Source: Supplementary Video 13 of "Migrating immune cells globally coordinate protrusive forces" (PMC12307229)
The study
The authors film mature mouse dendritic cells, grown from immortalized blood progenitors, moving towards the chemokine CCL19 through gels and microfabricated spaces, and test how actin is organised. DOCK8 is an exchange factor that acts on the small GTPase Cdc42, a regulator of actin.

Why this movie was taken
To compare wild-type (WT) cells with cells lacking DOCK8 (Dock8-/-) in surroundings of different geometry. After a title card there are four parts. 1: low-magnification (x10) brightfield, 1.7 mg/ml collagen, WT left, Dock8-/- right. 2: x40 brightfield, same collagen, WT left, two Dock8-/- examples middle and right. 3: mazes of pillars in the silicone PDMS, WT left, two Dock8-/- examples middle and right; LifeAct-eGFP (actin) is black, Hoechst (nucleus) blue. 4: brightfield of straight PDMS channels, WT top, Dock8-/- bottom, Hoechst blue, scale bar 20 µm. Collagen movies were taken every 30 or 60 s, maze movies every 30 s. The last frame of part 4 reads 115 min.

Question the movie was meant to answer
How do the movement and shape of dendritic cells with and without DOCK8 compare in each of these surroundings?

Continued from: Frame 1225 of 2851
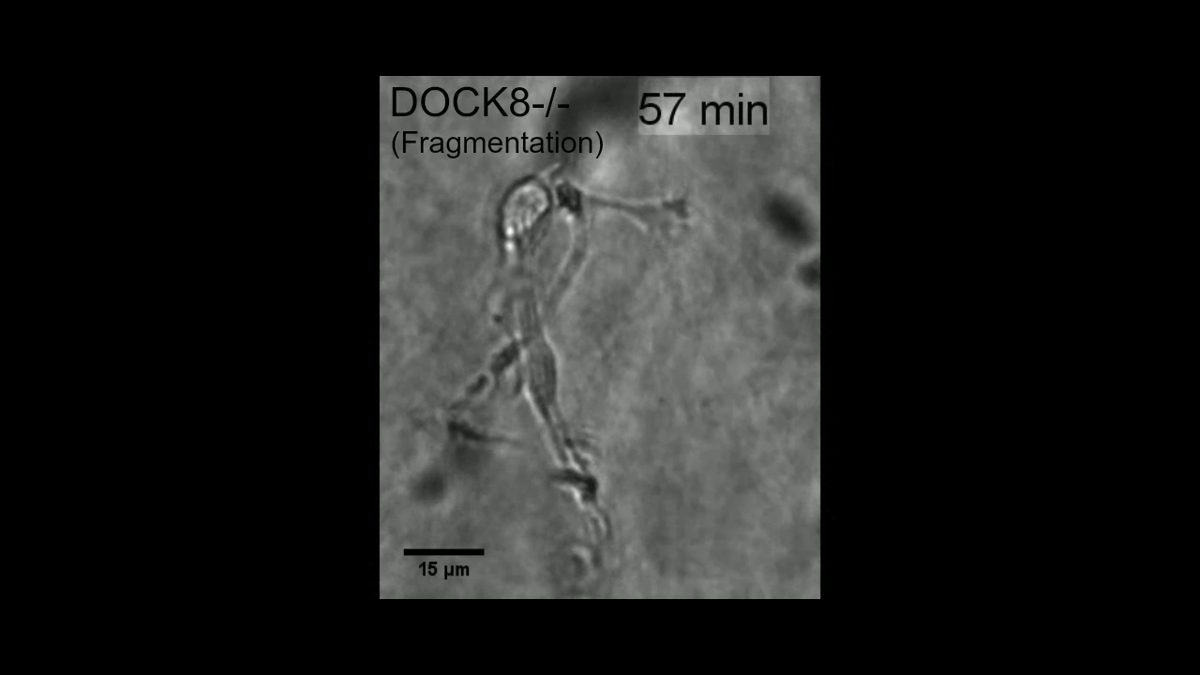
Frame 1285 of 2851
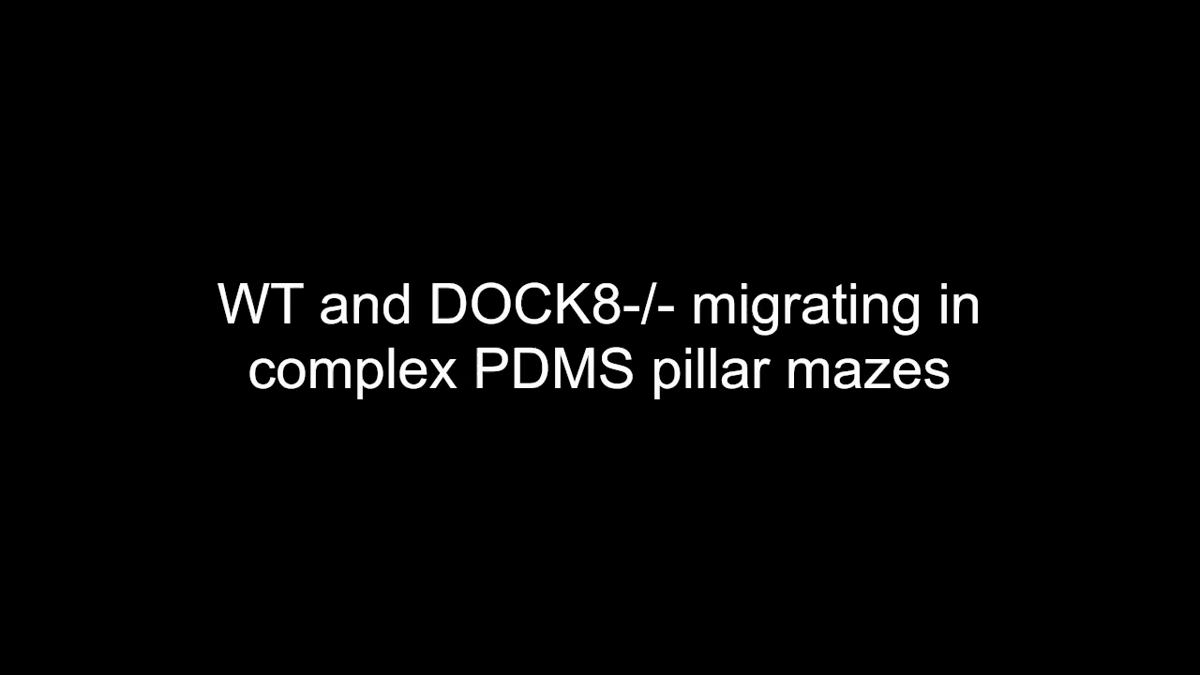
The Dock8-/- cell labelled fragmentation ends its clip by pushing hard into its newest front without withdrawing the older ones. From 57 to 61 min the upper process roughly doubles to about 40 µm, and its tip forks and then turns sharply, probably into another pore. Granular contents shift across the upper bend and gather at the base of this process, but its shaft stays thin, so the bulk, perhaps including the nucleus, has not followed. Meanwhile the lower limb keeps an active tip and side process.

The left arm now resolves into a lobed piece on a hair-thin strand to the limb and, beyond it, a spiky tip with no clear link. That favours local shedding of the tip, although an out-of-focus tether remains possible.

The title card now opens the pillar-maze test, where LifeAct and Hoechst can show whether each arm builds its own actin and which one the nucleus follows.

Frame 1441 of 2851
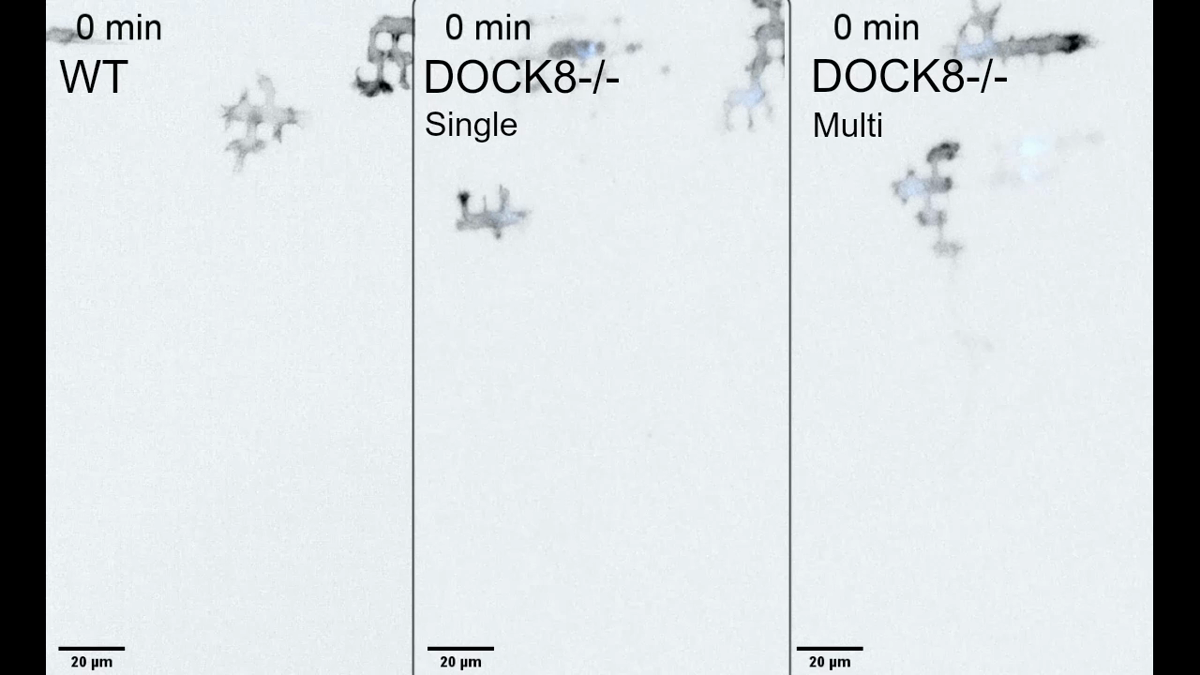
Dendritic cells of both genotypes enter the maze already branched, because the pillars offer each cell several gaps at once. At 0 min the central wild-type cell spreads arms about 30 µm across, and a neighbour loops around pillars, so branching by itself is not a DOCK8 defect. Regularly spaced side arms follow the pillar pattern.

LifeAct shows actin along bodies and arms in both genotypes, so Dock8-/- cells can still build it. In the cell labelled single, a dense spot sits at one arm tip, away from the nucleus. The cell labelled multi has its nucleus in a side lobe and its strongest actin at one end, while a very faint strand runs roughly 30 µm or more from the other end into empty maze, widening into a weak patch. This may be a thin, actin-poor protrusion, which would be vulnerable under tension, though continuity is uncertain. "Single" and "multi" may refer to breakage, but no break or movement is visible yet.

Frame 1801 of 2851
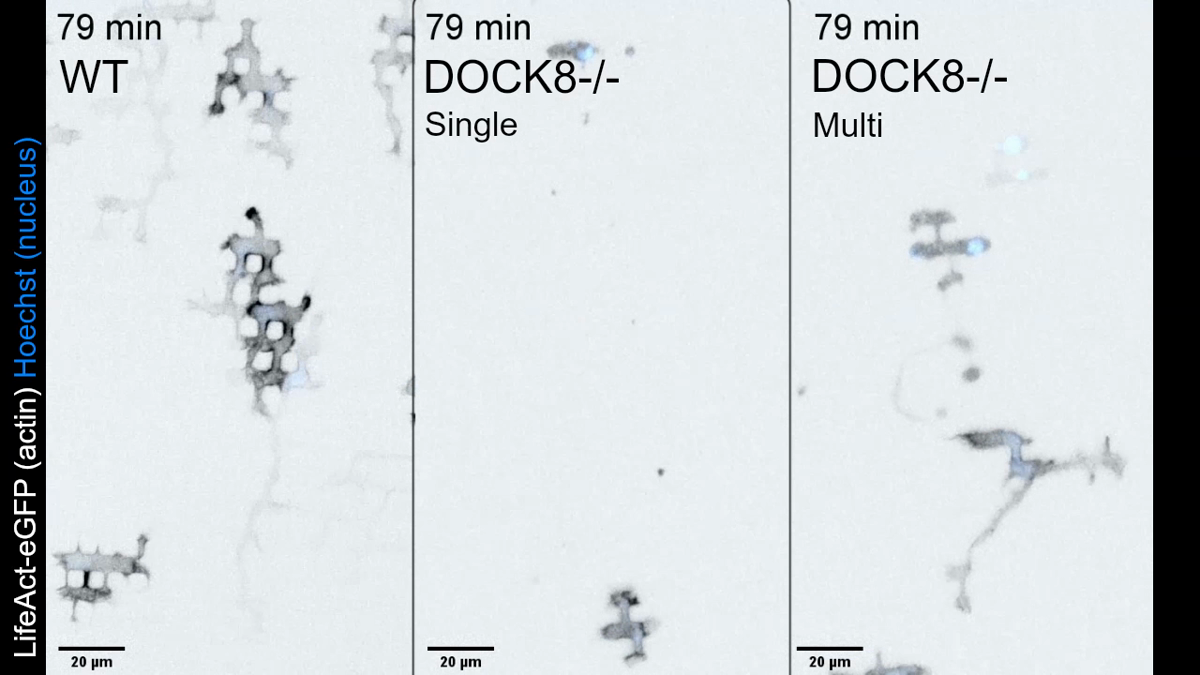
Wild-type cells crawl as coherent branched bodies, whereas the mutants labelled multi do not. The central wild-type cell travels about 160 µm in 43 min and exits, and in many frames from 3 min on it carries a dense LifeAct band in the neck between two pillars, re-forming as it passes each gap. Later arrivals show it too, beside the nucleus. Such a central actin pool could resist compression and tension. Some wild-type cells also trail long, thin processes, so stretching alone is not the defect.

The upper multi mutant moves its nucleus through a few gaps, stalls by about 17 min, and its leading arm thins to a strand with a patch at its end by 36-40 min. A second mutant crosses that patch at 46-53 min, after which only separate pieces without clear Hoechst signal remain along the strand. From about 55-62 min the stalled cell's Hoechst gathers into a bright spot with a smaller one at the other end of the body, consistent with nuclear condensation and death.

The second mutant extends arms in turn, one nearly 50 µm long, and withdraws most of them, while its nucleus shifts back and forth by about 20 µm. By 77-79 min three arms diverge from it.

The single mutant crawls throughout, at 3-5 µm/min for the first 20 min and more slowly later, leaving only LifeAct-positive specks a micrometre or two wide. Losing DOCK8 therefore spares motility, and large-scale breakage is not inevitable.

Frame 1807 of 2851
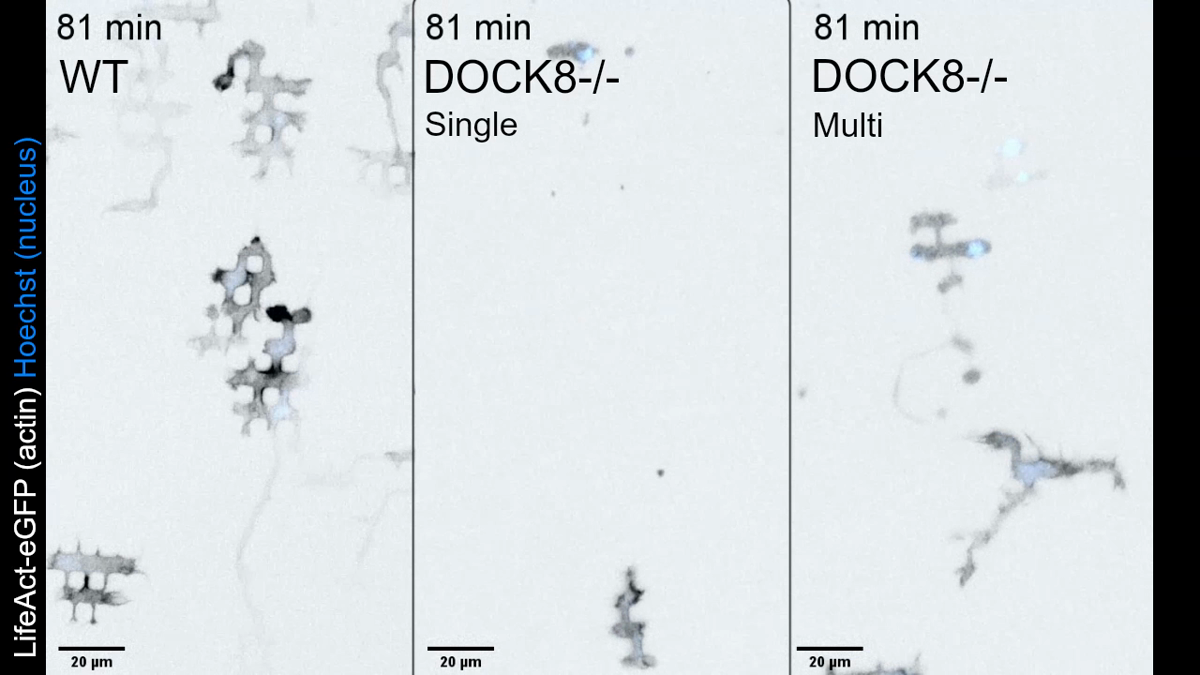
Wild-type cells move forward as linked units, with rear retraction, nuclear passage and front advance happening together. What looked like one central mass resolves into at least two neighbouring cells drawing apart. The lower one moves its nucleus about 10 µm in roughly 2 min while its trailing arms gather into a dense LifeAct knob, probably contracting actomyosin. A second dense band fills the neck just ahead of the nucleus, next to the spread leading body. That placement supports a central actin pool, which could brace the neck or help draw the nucleus through, although a faint overlapping cell obscures part of the front.

The three-armed Dock8-/- cell shortens its lower and upper-left arms by roughly 5-10 µm, and its drawn-out nucleus becomes more compact while LifeAct strengthens along the third arm. It can therefore retract, but has not yet settled on one arm. The stalled mutant and its rounded pieces barely move. The single mutant narrows into an intact column, its nucleus advancing slightly while its rear extends.

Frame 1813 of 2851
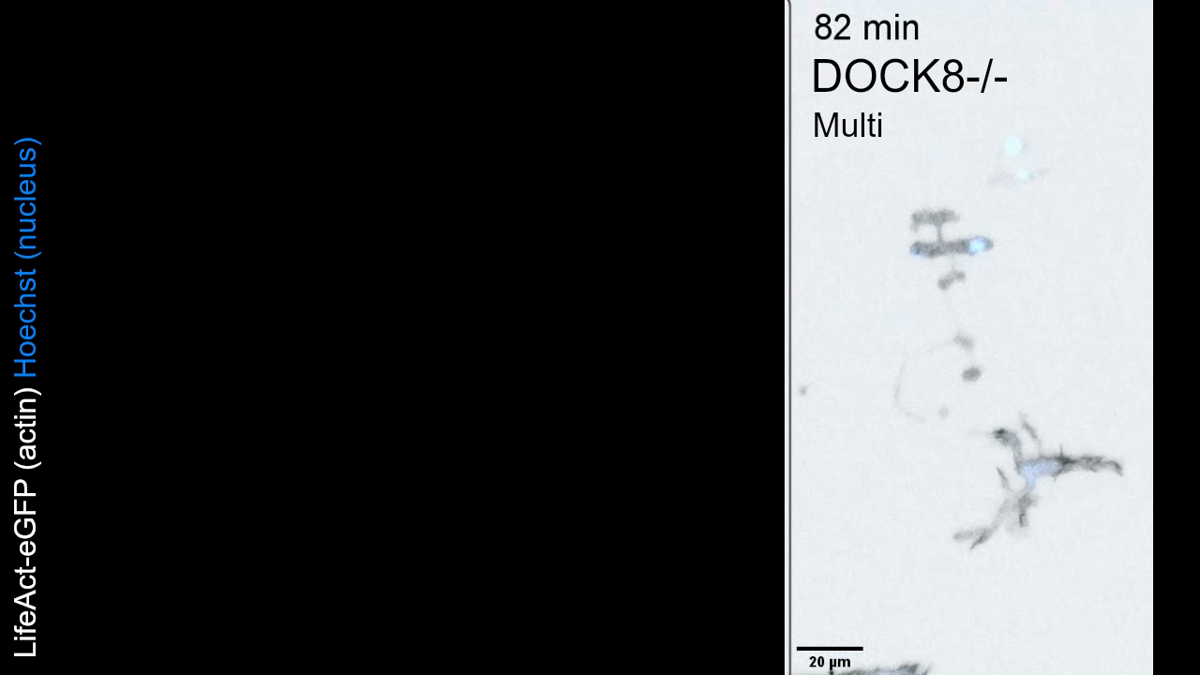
The three-armed Dock8-/- cell pulls arms back but sprouts new ones just as quickly, so it stays undecided instead of settling on one path. Within about a minute its lower arm shortens by roughly 10 µm and swings sideways into forked tips. The hooked end of its longest arm draws in, and the upper-left arm thins. Meanwhile a faint spike above the nucleus thickens into a side process about 10 µm long, and a short actin-rich process appears beside the lower arm. The nucleus stays at the junction, committed to none of them. Retraction therefore works in this cell; the difficulty is more likely in suppressing rival fronts or linking them mechanically, perhaps because central actin is weak, though LifeAct alone cannot show Cdc42 activity.

The stalled mutant and its rounded pieces keep their positions and weak LifeAct, with faint strands still between some pieces, so neither renewed crawling nor complete separation is evident. The wild-type and single clips have simply ended.

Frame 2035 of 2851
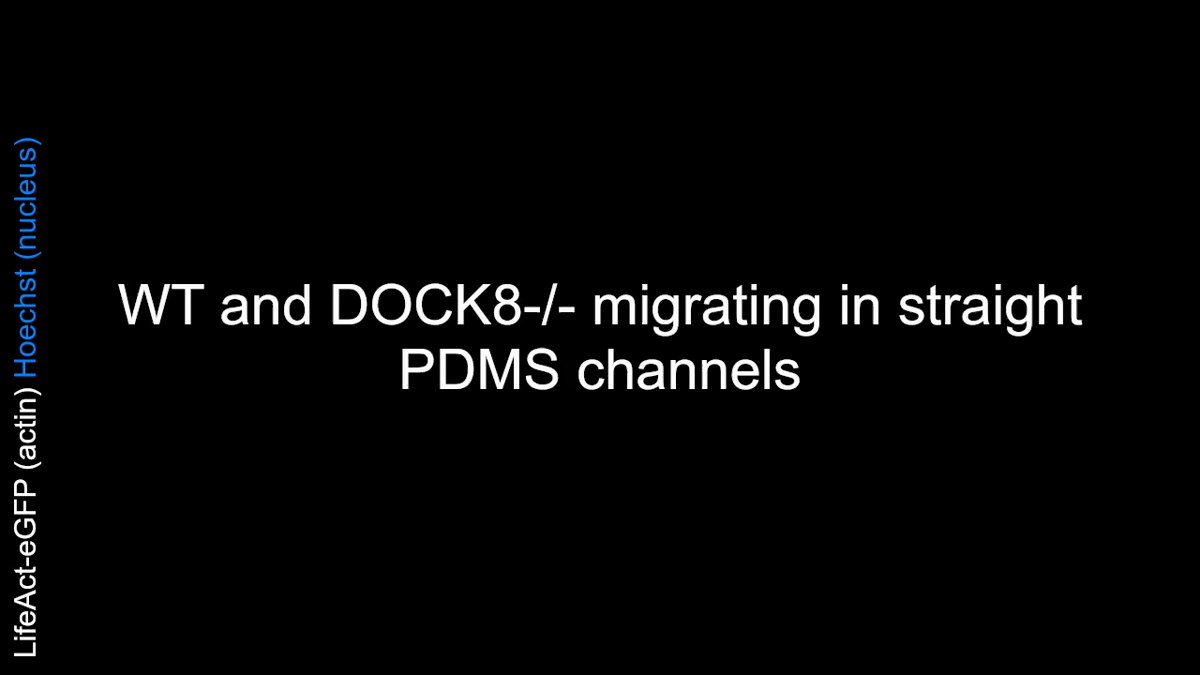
The branched Dock8-/- cell stays in one piece and pulls its long arms back, but cannot hold a direction. By about 85 min its three main arms have collapsed into a compact, many-pronged body. It then throws out thin, LifeAct-poor processes about 30 µm or longer in new directions: one by 99 min, another at 107, another at about 120-125 and one of roughly 45 µm at 130. The nucleus moves through different gaps and doubles back, covering roughly 65 µm of path for only about 15 µm of net displacement. Its motor machinery therefore works while polarity is unstable. LifeAct is strongest at the edges and tips, with little around the nucleus, consistent with a weak central pool.

The stalled mutant's detached pieces round up and separate by about 87 min. They lack clear Hoechst signal. One drifts without changing shape, probably passively. The two largest then disappear abruptly, each between successive images, at about 118 and 122 min, which fits lysis better than slow fading. The parent stays immobile, its Hoechst still condensed into bright spots, and its own lobes bead into round pieces, so it is probably dead or dying.

The title card opens the straight-channel test, where with few alternative paths a mutant should migrate normally if branching is the problem.

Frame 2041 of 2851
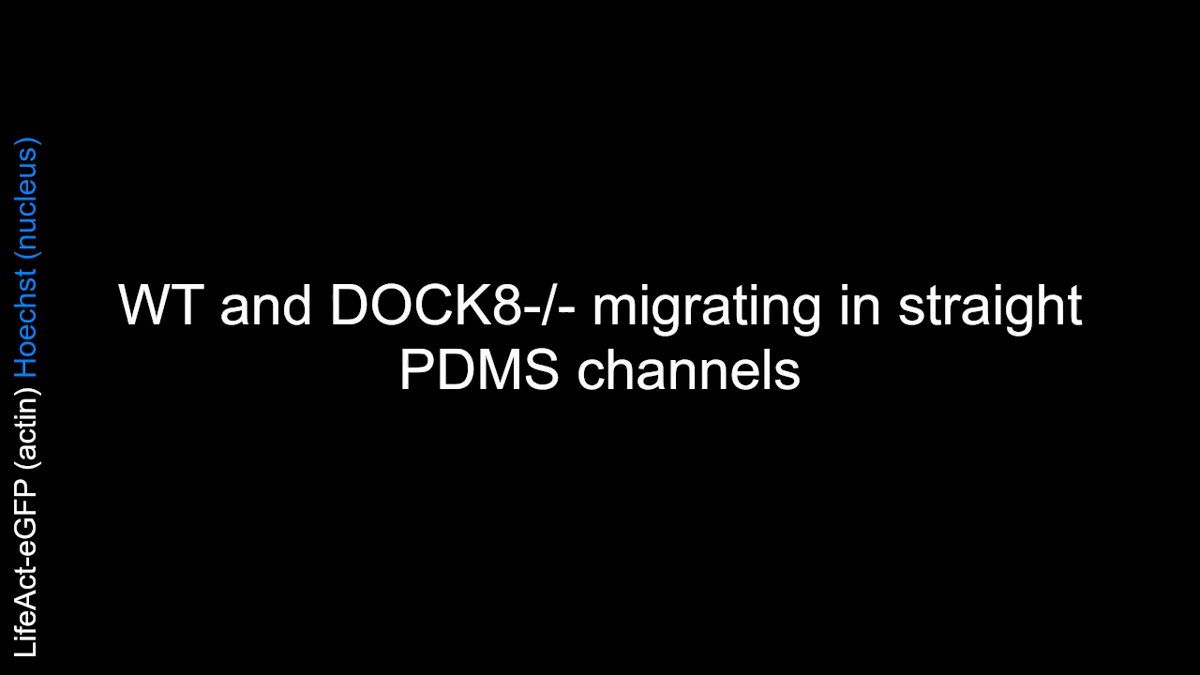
No dendritic cell of either genotype is in view: the title card for the straight-channel test is unchanged, so there is no new evidence about movement or shape.

A straight channel still confines and squeezes the cell and its nucleus, but largely removes the choice between paths, leaving mainly a front and a rear. If Dock8-/- cells keep pace there and stay whole, their trouble in collagen and mazes probably comes from handling rival protrusions. If they lag, stretch or break even on one track, a broader weakness in propulsion, nuclear squeezing or front-rear coupling becomes more likely. The nucleus, marked by Hoechst, should show whether the body keeps up with the front. The card also lists LifeAct, but this part is described as brightfield with Hoechst, so a central actin pool may not be testable here.

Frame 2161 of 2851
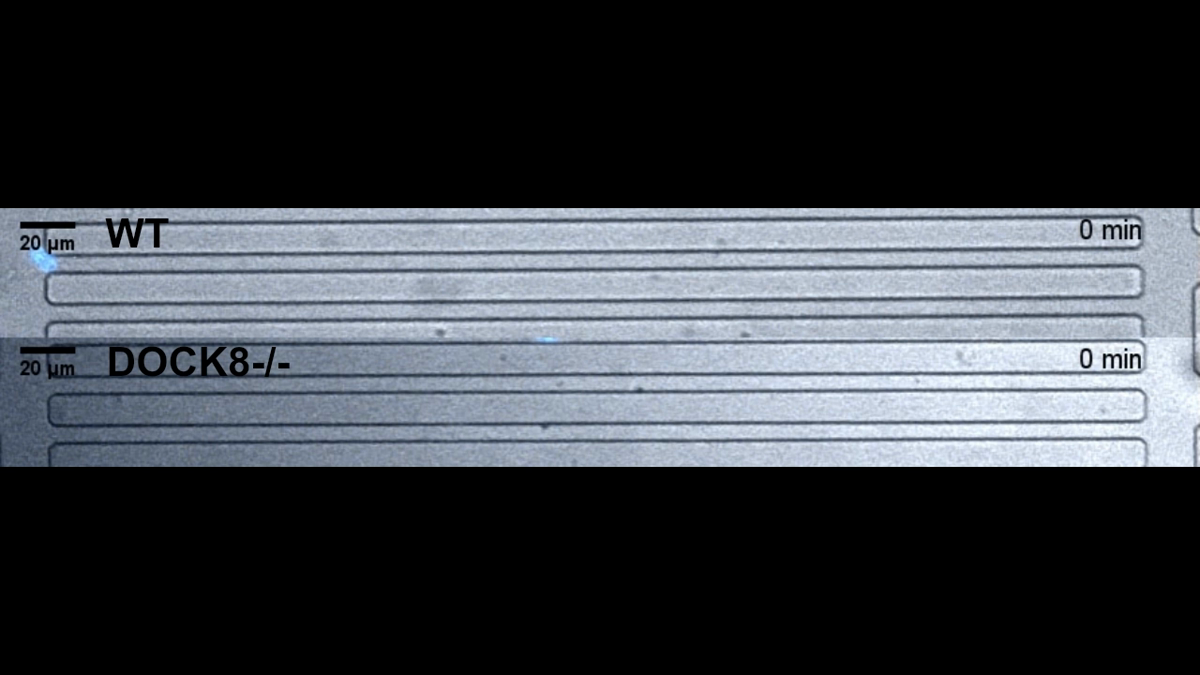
A wild-type dendritic cell is about to commit to a single track: at 0 min its Hoechst-stained nucleus, roughly 10 µm long and lying obliquely, sits at the mouth of a channel. The gap between the PDMS walls is only about 5 µm wide, so the nucleus will probably have to line up with the channel and narrow to follow the front. Brightfield barely outlines the cytoplasm here, so any leading process already inside could be missed.

The Dock8-/- cell to compare it with is not yet clear. Hoechst signal at the cropped upper edge of the mutant panel probably belongs to a cell already in a neighbouring channel, and no stained nucleus appears at the mouths in view. The two genotypes therefore do not start from matched positions. With about 400 µm of unbranched track, nuclear advance can report speed and persistence, but this single time point shows neither.

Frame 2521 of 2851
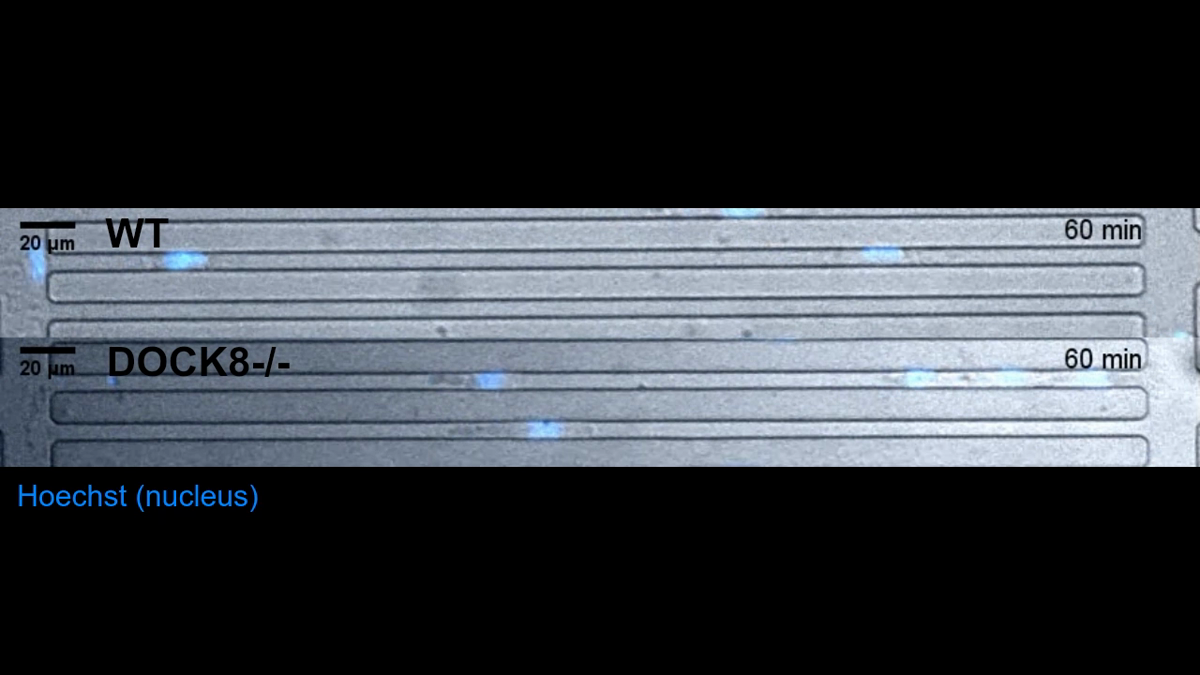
Dock8-/- dendritic cells travel fast and persistently on a single track, and already outpace wild-type cells. Tracked nuclei cross most of a channel at about 13, 8.5 and 8.6 µm/min in the first three wild-type cells, against about 11 µm/min in the first mutant and 14-19 µm/min in the next four. Losing DOCK8 therefore cripples neither propulsion nor nuclear squeezing. A mutant nucleus drawn out to 28 µm at the mouth at 50 min shortens steadily to about 13 µm by 60 min inside, so the deformation on entry is recoverable.

The mutants that bunch near the far end of the upper channel are in a head-on encounter. One cell enters from the exit at about 36 min and moves in by some 70 µm, meeting a cell coming the other way at 40 min. Both stall for about 10 min until a third arrives from behind, after which all three shift towards the exit. Crowding, not a motor defect, explains the pause.

Intact cells show no obvious stranded bodies, but brightfield could miss thin tethers. A small Hoechst-positive speck that enters at about 58 min is already moving along the channel, so it may be a piece of a cell broken at the mouth. With side paths largely removed, rival fronts have little room to form, supporting a defect in coordinating branches.

